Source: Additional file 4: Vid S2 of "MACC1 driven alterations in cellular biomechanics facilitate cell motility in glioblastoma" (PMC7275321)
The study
The authors overexpress MACC1, a gene linked to metastasis, in two human glioblastoma cell lines, U138 and U251. They compare these with empty-vector controls, testing motility, stiffness, adhesion, cytoskeleton and the formation of 3D aggregates.

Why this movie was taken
It is the example sequence for U138 cells in the 3D aggregate assay. 50,000 cells were plated in an agarose-coated well (liquid overlay) and left for 6 h before imaging, then imaged every 15 min. The 129 frames would cover about 32 h at that interval. Single panel, transmitted light, apparently no fluorescent marker. The red outline appears to be the aggregate edge found by the authors' tracking script; red marks inside it are not explained, but may be the tracked centre. Brightness relative to background is their measure of compactness. The caption does not say whether these are control or MACC1-overexpressing cells. No clock or scale bar is visible in the frames supplied.

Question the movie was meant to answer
How do the size, shape, brightness and internal structure of a U138 cell mass behave over time in this assay?

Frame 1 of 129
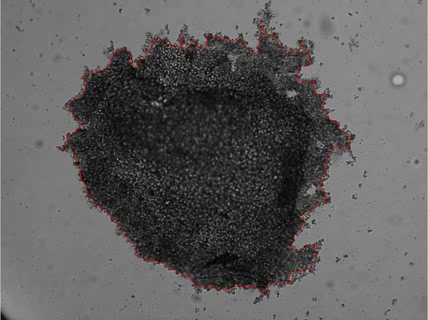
These U138 glioblastoma cells have settled onto agarose, which offers almost nothing for integrins to grip, so each cell's main available partner is another cell. In liquid overlay cultures generally, cells that touch first join through cadherins (often N-cadherin in glioblastoma) and secreted matrix. Cortical actomyosin then pulls on those contacts, shrinking and rounding the mass. The assay asks how far and how fast this population compacts. MACC1 could alter adhesion or contractility, but we don't know which MACC1 condition this is.

After 6 h of settling, the cells already hold together as one broad, irregular mass, but they have not compacted into a spheroid. Much of it resolves into a grain of bright points, probably single rounded cells acting as small lenses, so their boundaries have not yet merged into smooth tissue. Small clear gaps near the upper and right margins show that cell cover is incomplete there. Darker bands inside the right, upper and lower edges scatter or absorb more light, probably where cells are piled deeper or the sheet has begun to fold. The margin is ragged, with protruding clusters and notches, as expected if tension has not yet smoothed it. Scattered cells and small clumps outside remain unincorporated. A single frame cannot show whether contraction is under way.

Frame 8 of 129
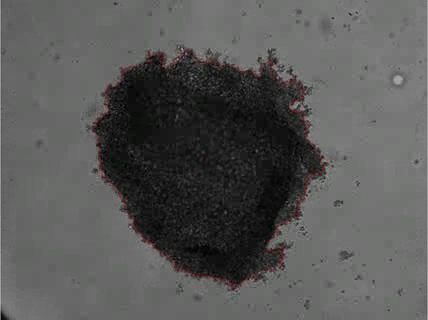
The cells are now clearly contracting together. Over about 1 h 45 min the mass narrows by roughly a fifth in width and a tenth in height, and its projected area falls by about a quarter. The left, right and upper margins move inward while the lowest edge barely shifts. Most detached cells outside are not swept in, so the pull probably travels through cell contacts, most likely by actomyosin tension on cadherin junctions, with agarose offering little resistance.

The mass also begins to turn: the lower fold, the hook and the interior grain shift clockwise by about 10° around its centre. Sliding this freely suggests that the agarose hardly holds the cells.

Several small gaps inside the mass close or shrink, while its interior darkens even relative to the background and its bright grain fades. With no large-scale shedding visible, the same cells are probably packing closer and piling deeper, though image compression exaggerates the loss of grain. The dark right-hand band and lower fold persist, carried along with the tissue.

Major lobes and notches, including the lower-right hook, also survive, and the outline is no rounder than at the start. So far the cells behave as a cohesive, shrinking sheet, with little of the rearrangement that would round it.

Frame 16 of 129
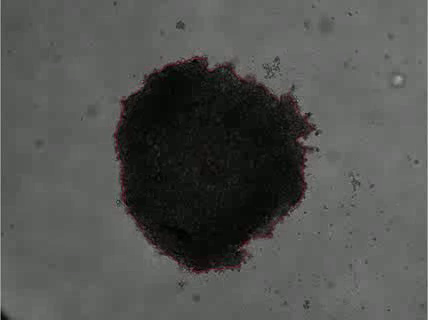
The cells keep compacting as one body, and the whole aggregate turns further. Over about 2 h the mass loses roughly 14% of its width and 10% of its height, with most of the narrowing in the first hour. Paired upper lobes, the right-hand notch, the lower fold and the lower-right hook all shift clockwise by about 20°, twice the earlier turn, while nearby settled debris stays put. This shows that the agarose holds the mass only weakly. Uneven contraction or fluid currents could supply the torque.

The left and upper-left margins become smoother, and the hook draws in beside the body, so rounding is now well under way: the outline's departure from a circle falls by nearly a third. Tension at the surface, probably from cortical actomyosin and stronger cell contacts, would pull protruding cells inward. The right side remains ragged.

The paler upper rim darkens and the right-hand band blends into its surroundings. The background dims gradually too, but the interior darkens faster, consistent with cells piling deeper. A loose clump drifts near the upper right without joining.

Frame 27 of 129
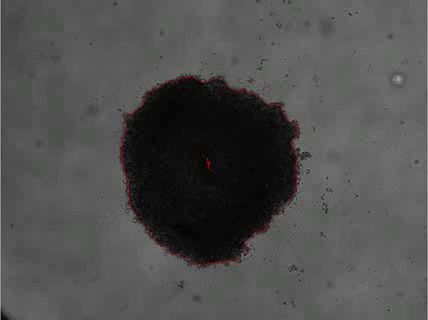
The cells are still compacting, but more slowly, as expected if packed tissue increasingly resists the pull. Over about 2 h 45 min the aggregate loses roughly 8% of its width and 11% of its height, and its projected area shrinks only about half as fast as in the previous interval. The upper and right margins retreat most. The clockwise turn has stopped, since paired upper lobes and the right and lower-right notches keep almost the same bearings.

Cells at the ragged right edge are drawn into the body: projecting tufts shorten and the shelf beside the lower-right hook flattens. Cortical tension, probably actomyosin-driven, would favour this rounding, yet the surviving notches show that rearrangement is incomplete.

The interior loses most of its cellular grain and darkens faster than the slowly dimming background, supporting denser or deeper packing. The lower fold is still faintly visible. Along the rim, single rounded cells still show, so the outermost layer is thinner or looser. A small clump reaches the right margin and stays there without visibly merging.

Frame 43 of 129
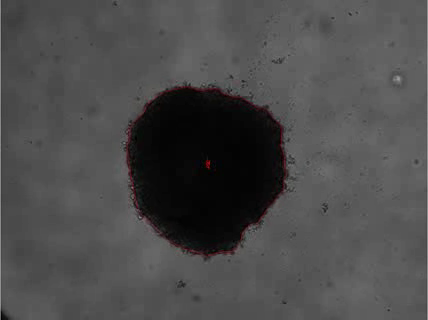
The cells are still compacting, but steadily losing pace. Over about 4 h the aggregate shrinks by roughly 10% in both width and height, and about 60% of that comes in the first 2 h. Crowded cells probably resist compression more as actomyosin tension squeezes out the remaining slack. The right margin retreats most, and there is no clear further rotation.

Smoothing now acts mainly at the scale of small cell groups. Cells in the upper-right tufts are drawn in, the notch between them nearly closes, and the paired upper lobes flatten into a slight dip. The broad outline hardly becomes rounder, and the lower-right notch softens into a shallow bay but persists, so cells there have not rearranged enough to fill it. This is what surface tension from cortical contraction and adhesion would give, since small bumps relax sooner than large ones.

The interior has lost its remaining grain, but it is now so dark that further packing would be hard to detect. Rounded cells still stud the left and lower-left rim, so the outer layer remains loosely joined. A loose clump lodges at the edge of the bay, then disappears, either incorporated or carried away.

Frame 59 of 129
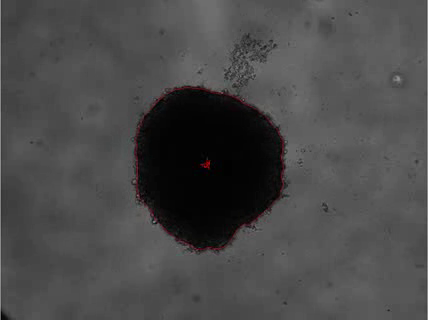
The cells keep compacting, but the aggregate is approaching a slower regime. Over about 4 h it loses roughly 7% of its width and 4% of its height, around half the previous interval's loss. Denser packing probably now resists most of the actomyosin pull, though the saturated darkness hides the interior.

Slow rearrangement continues at the surface. The upper margin becomes one smooth arc, and the lower-right bay widens and shallows without filling. Its lower lobe swings slightly clockwise while the left side straightens, suggesting a small renewed turn. Rounded cells remain proud of the left and lower-left rim.

A large raft of loose cells enters from above late in the interval, and its tip reaches close to the upper-right margin. Smaller clumps took a similar path earlier; one reached this margin and was lost from view. Fluid currents or a concave agarose floor could deliver them, since no bridge to the aggregate is visible before the raft approaches. Its open grain contrasts with the packed mass, and it has not visibly joined.

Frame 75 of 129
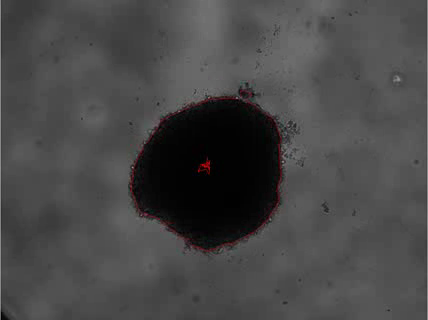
The aggregate shrinks more slowly than at any earlier stage, but now turns as one cohesive body. Its mean diameter falls by only about 3% over 4 h, so contraction is probably only just outpacing the packed cells' resistance; the larger changes in height mostly reflect rotation and the clump that touches the top. The turn starts slowly, then carries the lower lobe and its bay clockwise by roughly 45° in the last 75 min, about 55° in all. Both survive, so neighbouring cells largely keep their places, while nearby settled debris stays put.

The loose raft meets the upper-right margin within 45 min and its visible area dwindles. Its remnants then travel around with the aggregate, through about the same angle as the lobe, suggesting that at least some cells have adhered, probably through cadherins. Others may have been incorporated, hidden beneath the mass or dispersed.

A second, denser clump arrives from above during the fast turn and touches the upper margin. Fluid flow could drive both events; uneven pulling at the raft contact could also supply torque.

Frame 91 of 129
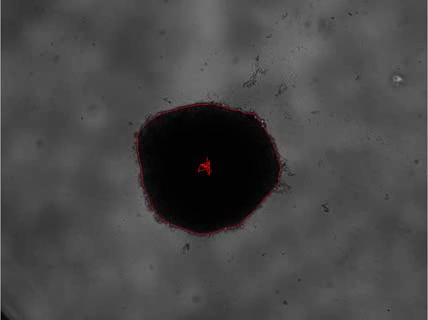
The aggregate's outline shrinks faster again: its mean diameter falls by about 9% over 4 h, roughly three times the previous interval's loss. The decline runs evenly through swings in both directions, so rocking alone does not explain it. Renewed compaction by actomyosin tension is one cause; a flattened body rolling progressively toward its edge is another. In other cell lines, aggregates of this age are still discs (PMC6361217), so the projected area alone cannot separate the two.

The body rocks instead of spinning: it turns clockwise by about 25° in 45 min, swings back roughly 15–20° over the next 1 h 45 min, then turns clockwise again by about 35°. A steady, cell-driven torque would not reverse like this. A loose string of cells arriving above the margin shifts a little during the back-swing but stays put during the next turn, so a fluid current is possible but not shown.

The denser clump stays in place during the first turn, then moves with the body, indicating that it has joined. It sinks almost from view, stands out again twice, then flattens into a shoulder. Tilt probably hides and exposes it, so the shoulder is not yet proof of absorption. The raft remnants also follow each swing. The old bay flattens to an almost straight face, though tilt may contribute; blunt corners show that rounding is incomplete.

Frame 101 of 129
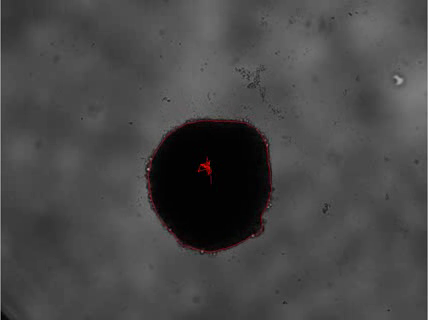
The aggregate is still shrinking, at a little under the previous pace: its mean diameter falls by about 5% in 2 h 30 min. Over that time it turns roughly 90–95° clockwise, so its former width becomes its height. Sustained actomyosin tension is the likely cause of the shrinkage, although tilt could account for part of it.

The turn is fastest in the first 75 min, then fades as the whole aggregate slides toward the lower margin, mostly in the last hour. Settled debris beside it barely moves, and the loose string of cells above stays behind, so the agarose still offers little grip. Local fluid flow, settling on an uneven floor or a change in how the body rests could cause the slide.

At the earlier shoulder, a notch opens and a knob stands out again, so the joined clump is still a distinct group of cells. Tilt may expose it, or neighbouring tissue may have contracted around it. Elsewhere, rounded cells still bead the rim. The raft remnants disappear from the margin early on, so their attachment may have been temporary, or the turn may have carried them beneath the mass.

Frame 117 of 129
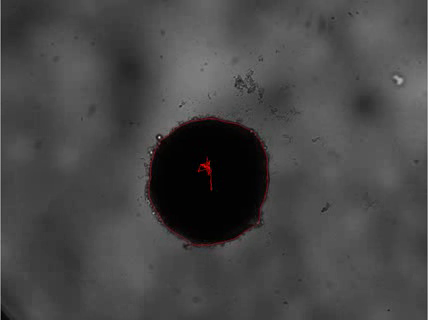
The cells are still compacting, but far more slowly: over 4 h both axes shorten by only about 3%. Packed tissue probably now resists most of the actomyosin pull, although tilt could produce a change this small and the saturated interior hides further packing.

Surface remodelling remains easier to see. The flat upper face becomes an arc, the upper-right corner blunts, and the notch beside the joined clump opens into a shallow slope as its knob shrinks to a small point. Most of that happens in the first 2 h, when the broad outline becomes clearly rounder with little rotation, which supports absorption by surface tension.

The aggregate continues its slide for about 90 min, then drifts back past its starting position while the knob partly swings back. This reversal again argues against a steady drive in one direction and shows how loosely agarose holds the mass; the force behind it is not visible.

Rounded cells still bead the rim, and one stands increasingly proud at the upper left. It could be weakly attached, dividing or dying; unlabelled contrast cannot distinguish these.

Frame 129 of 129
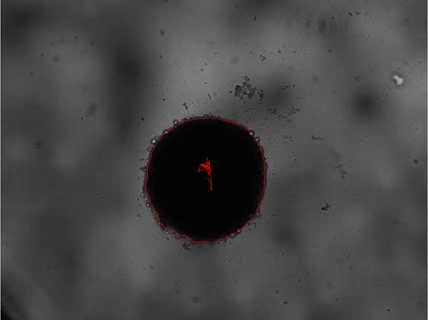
The aggregate is now close to its limit of compaction: over 3 h its width does not measurably change and its height falls by only about 2%, small enough for tilt to explain. The actomyosin pull is probably nearly balanced by the packed cells' resistance, although the saturated interior could hide further packing. By my running estimates, this population has drawn itself to roughly half its starting diameter.

Surface rearrangement continues. The joined clump's remaining point blunts and the slope beside it fills, mostly in the first 2 h, leaving a nearly even curve. This supports absorption by surface tension, with little rotation to mimic it. The lower-left face, however, flattens and turns slightly scalloped.

The proud upper-left cell is lost as a distinct bead within about an hour, while smaller rounded cells stand out nearby. It may have divided, detached or been drawn in. Many rim cells remain rounded, so even this compact mass keeps a loosely joined outer layer.

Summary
On agarose, U138 cells have little to grip except each other. By 6 h after plating they already form one ragged, cohesive sheet. Over the next 32 h they draw it into a compact, nearly round aggregate at roughly half its starting diameter and a quarter of its projected area. Actomyosin tension acting through cadherin contacts is the likely engine, though neither is labelled. In other cells, blocking actin assembly or myosin II impairs this kind of aggregation (PMC6361217, PMC7675981).

About 55% of the diameter loss comes in the first 6.5 h, as gaps close and the interior darkens. Shrinkage slows steadily until about 18.5 h, probably because packed cells resist further squeezing. It then speeds up about threefold from 18.5 to 22.5 h, while the aggregate rocks, stays fast to 25 h and nearly stops by the end. The late burst may be renewed compaction, a flattened body rolling toward its edge, or both.

Rounding starts about 2 h after shrinkage and comes in two phases. Large tufts are drawn in between about 2 and 6.5 h. Only fine bumps then smooth, while a broad bay and lobe survive until the aggregate turns; the outline becomes nearly circular between about 19 and 32 h. Surface tension driving slow cell rearrangement would fit, with tilt contributing. The aggregate turns by about 30° in the first 4 h, then turns, rocks and slides most strongly from about 15 to 25 h. A loose raft arrives at about 14.5 h and a denser clump at about 18 h; the clump joins and is nearly smoothed away by 32 h.

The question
The movie answers it partly. Size and shape are clear in projection: the mass shrinks fast, slows, shrinks faster again during rocking, then levels off (frames 1, 27, 75, 91, 129), and its ragged margin becomes nearly circular by frame 129. True volume is unknown because the body tilts. The growing internal mark matches the path of the aggregate's centre.

Brightness falls quickly and faster than the dimming background, supporting denser or deeper packing, but the interior is almost black by frame 43, so later compaction is hidden. Internal structure is readable only early: grain and gaps in frame 1 are mostly gone by frame 27, and the lower fold fades soon after. The paper's empty-vector U138 example compacts similarly, then pushes out a large mass from its side; no such bursting occurs here within 129 frames. One aggregate of unknown MACC1 status says nothing about MACC1's effect.

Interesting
1. The aggregate reverses its rotation (frames 78–85) and its slide (frames 101–117). A steady cell-driven torque is unlikely, but the cause is open: a loose string of cells nearby shifts with one swing and stays put during the next, so currents are not established. Tracer beads would reveal flow, and blebbistatin or a fixed aggregate would show whether cell activity is needed.

2. Incoming groups fare differently: the raft's remnants vanish from the margin, while the denser clump is carried along and nearly absorbed over about 13 h, after repeatedly sinking from view and standing out again. Clumps with stronger internal contacts may fuse better, as cohesive tissues do elsewhere. Joining is fairly certain, the reason is not. Labelled clumps of different ages, with or without N-cadherin blockade, would test it.

3. Shrinkage accelerates at 18.5–22.5 h, just as the body rocks. In other lines, aggregates are discs at 24 h and spheres by 48 h (PMC6361217), so a change of height is plausible here. Side-view or light-sheet imaging would separate true compaction from rolling.

4. Rounded cells bead the rim even at 32 h. They could be weakly adherent, dividing or dying. Their persistence as a population is clear, their identity unknown. Confocal imaging with an N-cadherin stain, a mitotic marker and a death dye would separate these possibilities.

